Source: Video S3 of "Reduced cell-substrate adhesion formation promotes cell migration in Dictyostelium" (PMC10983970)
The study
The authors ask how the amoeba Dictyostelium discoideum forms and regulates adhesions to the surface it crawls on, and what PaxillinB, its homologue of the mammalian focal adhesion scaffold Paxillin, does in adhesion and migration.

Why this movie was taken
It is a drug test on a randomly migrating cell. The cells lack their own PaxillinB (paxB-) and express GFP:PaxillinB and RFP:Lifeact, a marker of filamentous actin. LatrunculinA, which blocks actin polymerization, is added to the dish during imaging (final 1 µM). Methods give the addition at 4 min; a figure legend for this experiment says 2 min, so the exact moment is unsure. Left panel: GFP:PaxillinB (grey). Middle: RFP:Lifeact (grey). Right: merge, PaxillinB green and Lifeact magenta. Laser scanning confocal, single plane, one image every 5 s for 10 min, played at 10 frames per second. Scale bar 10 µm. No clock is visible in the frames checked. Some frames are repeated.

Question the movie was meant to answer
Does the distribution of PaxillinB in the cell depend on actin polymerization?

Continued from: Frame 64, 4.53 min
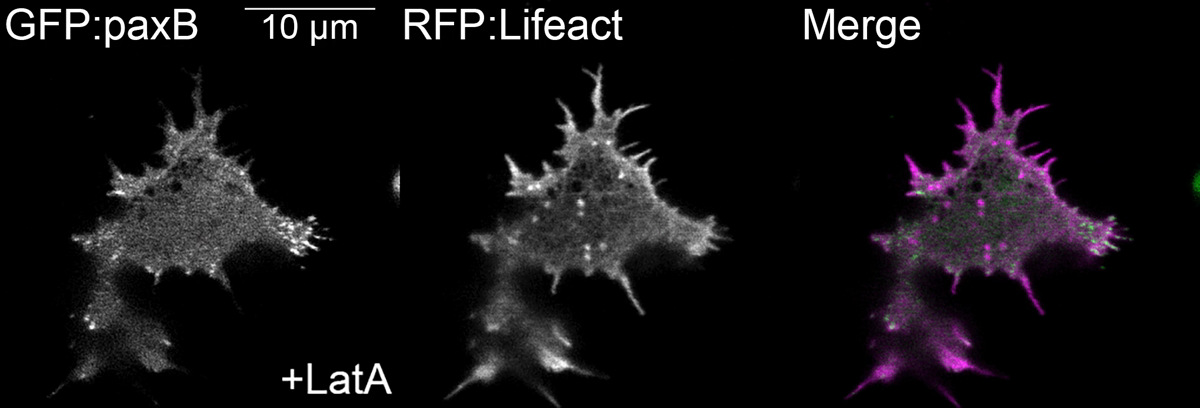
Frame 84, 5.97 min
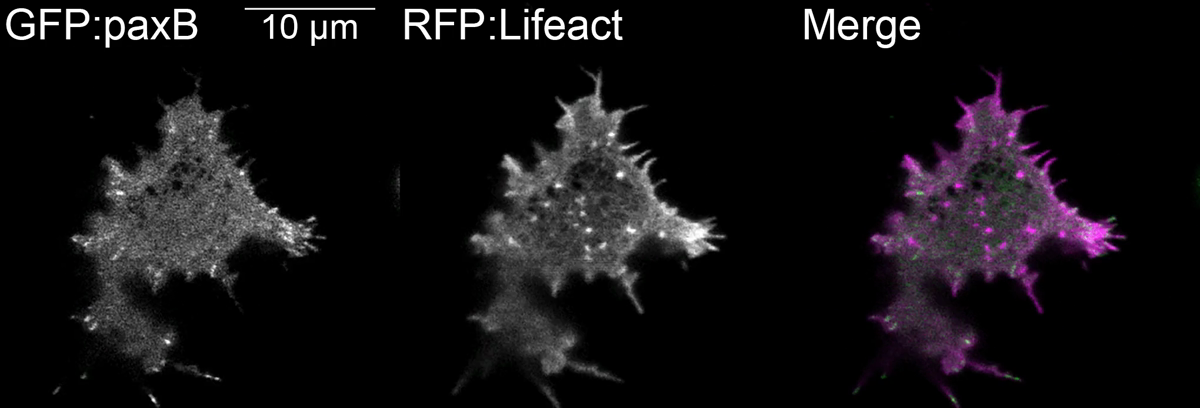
The cell is still reshaping at its usual speed just after the label. The movie holds the labelled image, so only one new image, about 5 s later, ends this interval; the long apparent stillness says nothing about a LatrunculinA stall.

In that single step the raised pseudopod loses its sharp F-actin-rich tips and becomes blunt, rounded knobs on thin processes. At the crowned end, cytoplasm fills the spaces between the filopodia as a broad lobe, so protrusion continues. The overlap between the two outlines is within the range of earlier steps.

Roughly half of the inner actin foci sit where they were, as expected for foci lasting several seconds, and others appear beside them. Lifeact also brightens in the opposite arm, perhaps through compaction of its actin.

PaxillinB keeps its dense streaks in that arm and many marginal spots, and now marks the ends of the thin processes beneath the blunted pseudopod, probably contacts that hold while the lobe withdraws. The foci remain without matching PaxillinB. No loss of adhesion sites or F-actin is evident yet.

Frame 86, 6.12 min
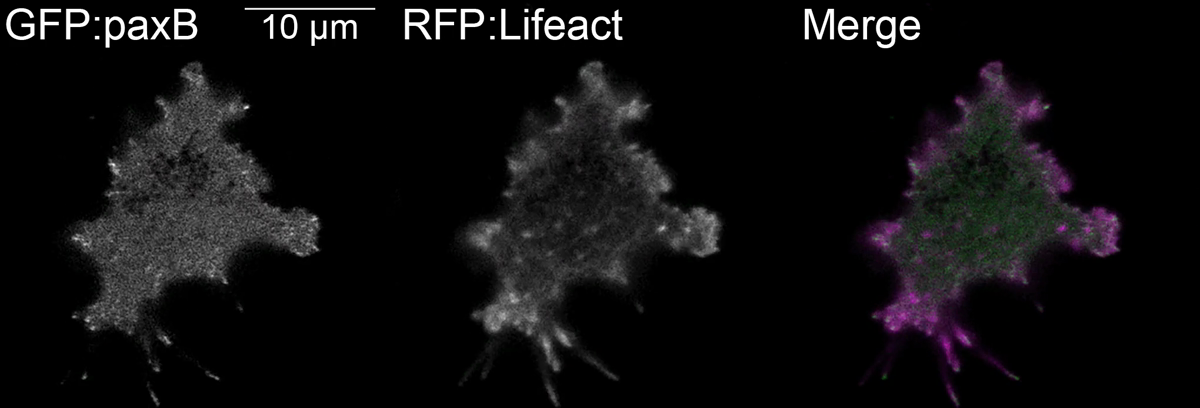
Actin structures blunt and the ventral cortex dims within about 15 s of the labelled image, possibly the first effect of LatrunculinA. Over two imaging steps the sharp filopodia at the crowned end and along the adjoining flank shrink into blunt knobs, and the spiky opposite arm becomes a rounded lobe. Lifeact over the body falls by about half, and survives mainly in marginal clumps, strongest in the lower lobe. The diffuse PaxillinB pool dims by only about a fifth, so lost focus alone does not explain the change. However, the cell showed a comparable dip near 2 min, before the label, so only a lasting loss would clearly implicate the drug.

The margin is not frozen: the lower lobe rejoins the body, and a flank process swells, then withdraws. Inner foci stay numerous for one step but at new positions, and then most fade.

PaxillinB thins in the opposite arm but keeps spots along its outer edge and the far margin. On the lower lobe's fibres its spots stay in place while dimming, so PaxillinB outlasts much of the local filament loss, though not undiminished.

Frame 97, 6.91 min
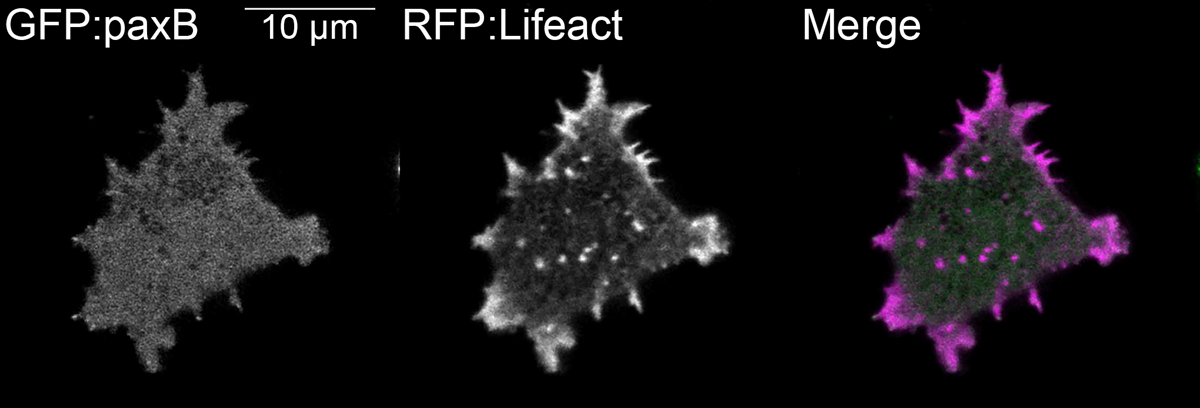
The cell rebuilds F-actin at its margin and in foci, but its ventral cortex stays depleted. Lifeact over the body remains at roughly half to six tenths of the PaxillinB pool for the whole interval, against about 0.7 to 0.9 just before the label. The dip near 2 min recovered within about 15 s; this one lasts nearly a minute, so partial LatrunculinA action fits better than focus. Margin change per step also falls to about half its earlier value.

Within that limit the cell still reshapes. The lower fibres withdraw, a lobe grows from the lower margin, and cytoplasm fills the concavity beside the opposite arm, making the cell broadly triangular. Blunt knobs become sharp, Lifeact-rich spikes. Inner foci change position and strengthen, evidence that filaments still assemble locally, about 70 s after the labelled image.

PaxillinB moves the other way: detectable spots roughly halve, fading in the opposite arm and along most of the edge, while the diffuse pool does not dim. Bleaching therefore cannot explain the loss. Spikes and foci rich in F-actin do not retain PaxillinB, although fewer new contacts, rather than active disassembly, could cause the decline.

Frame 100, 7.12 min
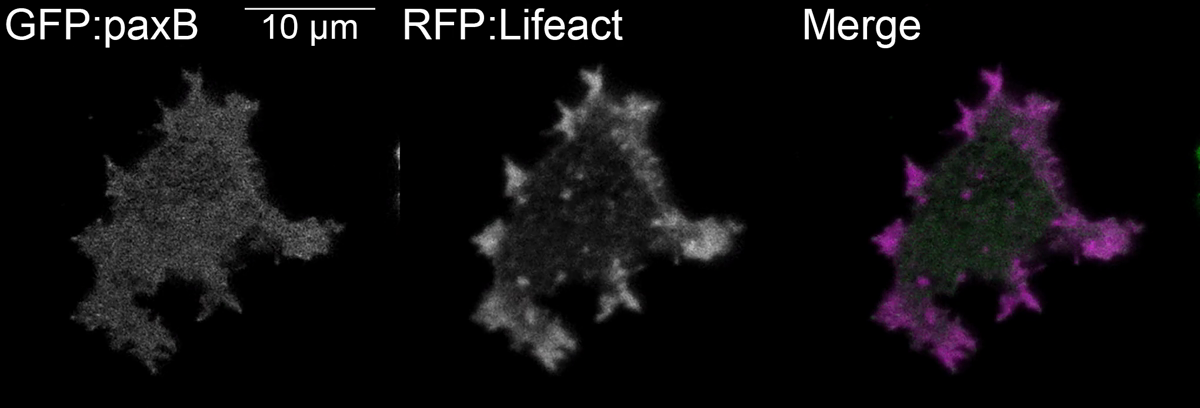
The cell's partial recovery gives way to local retraction: the body pulls in between projections that stay put. Over about 15 s the lower margin caves in between the lower lobe and the paired spikes, and the concavity beside the opposite arm deepens, thinning its neck while its end stays out. The cortex is probably contracting against tips still attached to the substrate.

F-actin shows no further net loss. Lifeact dims over the body, but the diffuse PaxillinB pool dims by about the same third, so this is mostly focus or detection. A row of inner foci beside the retracting margin fades within seconds, yet signal persists in the marginal lobes. The spiky flank blurs into a broad ruffled band, and the lower lobe widens at its end. A few foci appear at new positions, so some assembly continues. Weakening under LatrunculinA is plausible, but similar retraction occurred before the drug.

PaxillinB stays diffuse, with only faint marginal puncta. The tips hold without conspicuous PaxillinB clusters, so any adhesion there may need little of it, or the remaining spots are too dim to resolve.

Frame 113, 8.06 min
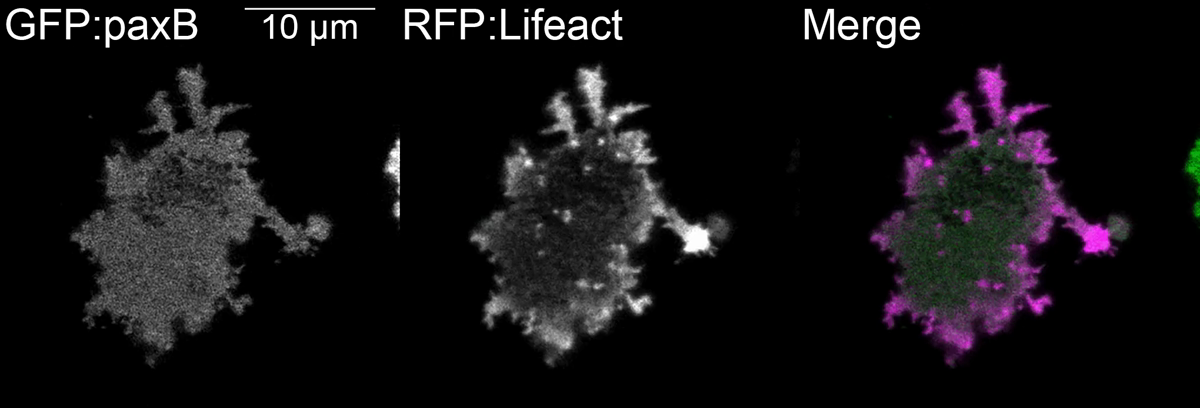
The cell now draws its outlying parts into a compact body while its actin stays dynamic. The lower lobe pulls in, briefly leaving thin fibres that carry some PaxillinB, and cytoplasm fills the notch beside the paired spikes, so last note's caving-in did not continue. At the far end, a broad lobe narrows into Lifeact-rich fingers.

The opposite arm changes most. Its neck thins, its end rounds, and within the last 10 s or so Lifeact condenses into an intense clump. Beyond the clump sits a smooth, round bulge with diffuse PaxillinB but little Lifeact. This looks like a bleb, where pressure pushes membrane off a weakened or contracting cortex; LatrunculinA could favour that, but Dictyostelium also blebs without it.

Inner foci multiply, thin out and reappear elsewhere, so complete actin blockade is unlikely. PaxillinB stays mostly diffuse and does not concentrate with the actin clump or foci, so dense F-actin alone is not enough to recruit it.

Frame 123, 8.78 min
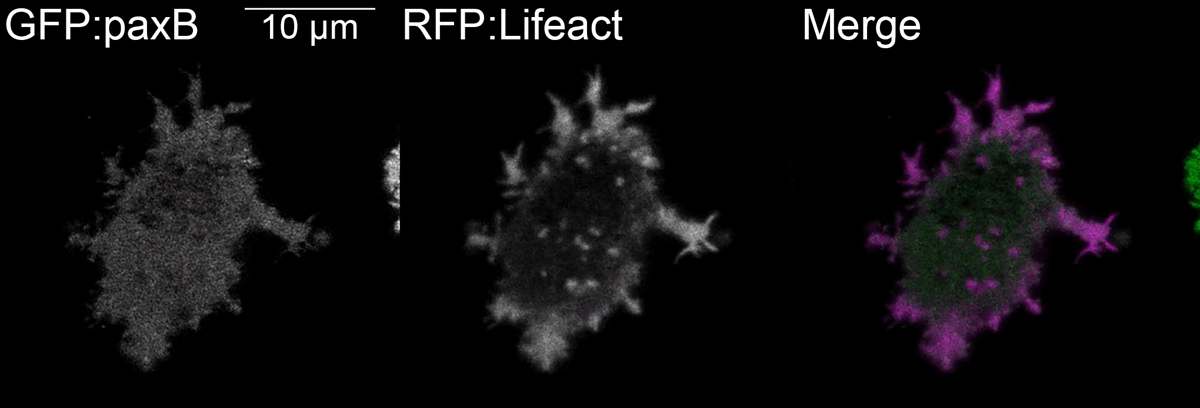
LatrunculinA now seems to limit large-scale protrusion without stopping actin turnover. The body keeps its position, and only modest remodelling occurs. The flank away from the arm withdraws, leaving a forked, Lifeact-rich remnant, probably retraction fibres. Next to it a small knob swells and shrinks, while a rounded lobe grows from the lower margin. Inner foci multiply and keep changing position, so filaments still assemble locally. The rest of the ventral cortex stays comparatively dim in Lifeact, perhaps because scarce monomers go to these sites.

The intense clump in the arm disperses within about 10 s into a spiky end. The smooth bulge beyond it shrinks but never gains clear Lifeact. A normal bleb usually rebuilds its cortex within seconds, so this could reflect blocked polymerization, or a membrane remnant rather than a bleb.

PaxillinB stays diffuse, with only faint marginal puncta and none clearly at the foci. Its clusters have not recovered although F-actin-rich projections remain. Both markers dim at the end, so bleaching or focus may hide weak sites.

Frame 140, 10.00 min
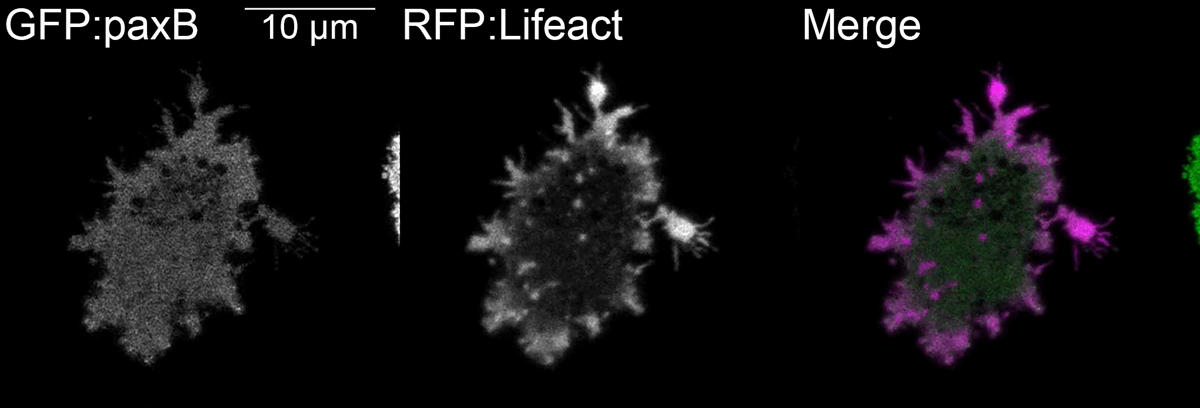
LatrunculinA leaves the cell almost stationary but does not abolish actin assembly. Over more than a minute the body keeps its place, while short spikes and small lobes come and go around the margin and inner Lifeact foci keep appearing at new positions, so some local filament turnover continues. 1 µM therefore probably gives only a partial block.

F-actin also gathers in the outlying parts. The arm's neck thins, briefly leaving the plane, and its end rounds into a Lifeact-rich, spiky knob. The tip projection at the crowned end likewise becomes a bright knob on a thin stalk. Contraction around narrowing necks, without new protrusion, could explain both.

PaxillinB stays diffuse, excluded from round dark spaces that are probably vacuoles, and does not concentrate in the knobs or foci. Bleaching alone should dim clusters and pool together, so the lost contrast suggests real dispersal. PaxillinB clusters may thus need normal actin dynamics rather than dense F-actin, but without an untreated control, ordinary contact turnover and focus remain possible.

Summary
Dictyostelium crawls by polymerizing actin into protrusions and gripping the substrate through brief contacts. Before the drug, pseudopods and filopodia grew and collapsed within seconds. Lifeact was strong in newly covered areas at once, whereas PaxillinB spots there became about four times denser over the next 20 to 30 s. Many spots stayed put while the edge moved, but all eventually turned over. Several filopodia and most inner actin foci had little PaxillinB.

The +LatA label appears at 4.53 min and its image is then held for 20 frames. At one image per 5 s it falls about 5.25 min into the recording, so 6.12, 6.91 and 10.00 min are only about 0.25, 1.2 and 4.75 min later. Neither stated addition time matches the label. By 6.12 min projections were blunt and ventral Lifeact had fallen. Spikes and foci recovered, but the ventral cortex did not: Lifeact there stayed near half of the PaxillinB pool, against about 0.7 to 0.9 just before the label. Margin change per image halved, and the body became nearly stationary. PaxillinB spots faded by 6.91 min, leaving mainly a diffuse pool. LatrunculinA therefore seems to have limited and redistributed actin assembly rather than abolished it.

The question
Yes, in part. The movie supports a dependence of PaxillinB clusters on normal actin polymerization. The ventral F-actin loss comes first, within about 20 s of the labelled image, and the cluster loss follows within about a minute. Strong spots fall to roughly a third to a half of their earlier number, and Lifeact-rich knobs and foci do not recruit PaxillinB. The diffuse pool persists, so it is clustering that is sensitive, not PaxillinB's presence in the cytoplasm.

Bleaching is an unlikely cause, because the pool stays nearly as bright as just before the label. In Video S1, an untreated cell on another microscope keeps its spots through 10 min. The proof is still incomplete: this is one cell without a matched vehicle control, and the actin block looks partial. Inner PaxillinB spots had already become briefly sparse near 2 min, although marginal ones remained. The movie cannot separate direct dependence on filaments from fewer new contacts as protrusion slows.

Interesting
1. Actin foci outlast the ventral meshwork. They stay numerous under LatrunculinA and persist somewhat longer, above chance to about 15 s rather than 5 s, though the stiller cell may contribute. Foci may compete better for scarce monomers, perhaps through Arp2/3, while slower assembly delays their completion. Confidence is moderate for persistence, low for mechanism. Test with Arp2/3 and clathrin markers, an Arp2/3 inhibitor and a LatrunculinA dose series.

2. The footprint hardly shrinks, and tips hold against inward-curving edges, with few visible PaxillinB clusters. Attachment may use dispersed PaxillinB or other proteins such as talin, or the cell may simply be too slow to round up. Confidence is low to moderate. Test with interference reflection imaging, labelled talin and flow detachment of paxB- and rescued cells, with and without drug.

3. Raised pseudopods often seem to touch down tip first, gaining PaxillinB spots before their necks return to the plane. Contact itself could trigger clustering. Confidence is moderate for the order, low for the cause, because a single plane hides raised parts. Test with fast volumetric imaging plus TIRF, and on surfaces of differing adhesiveness.

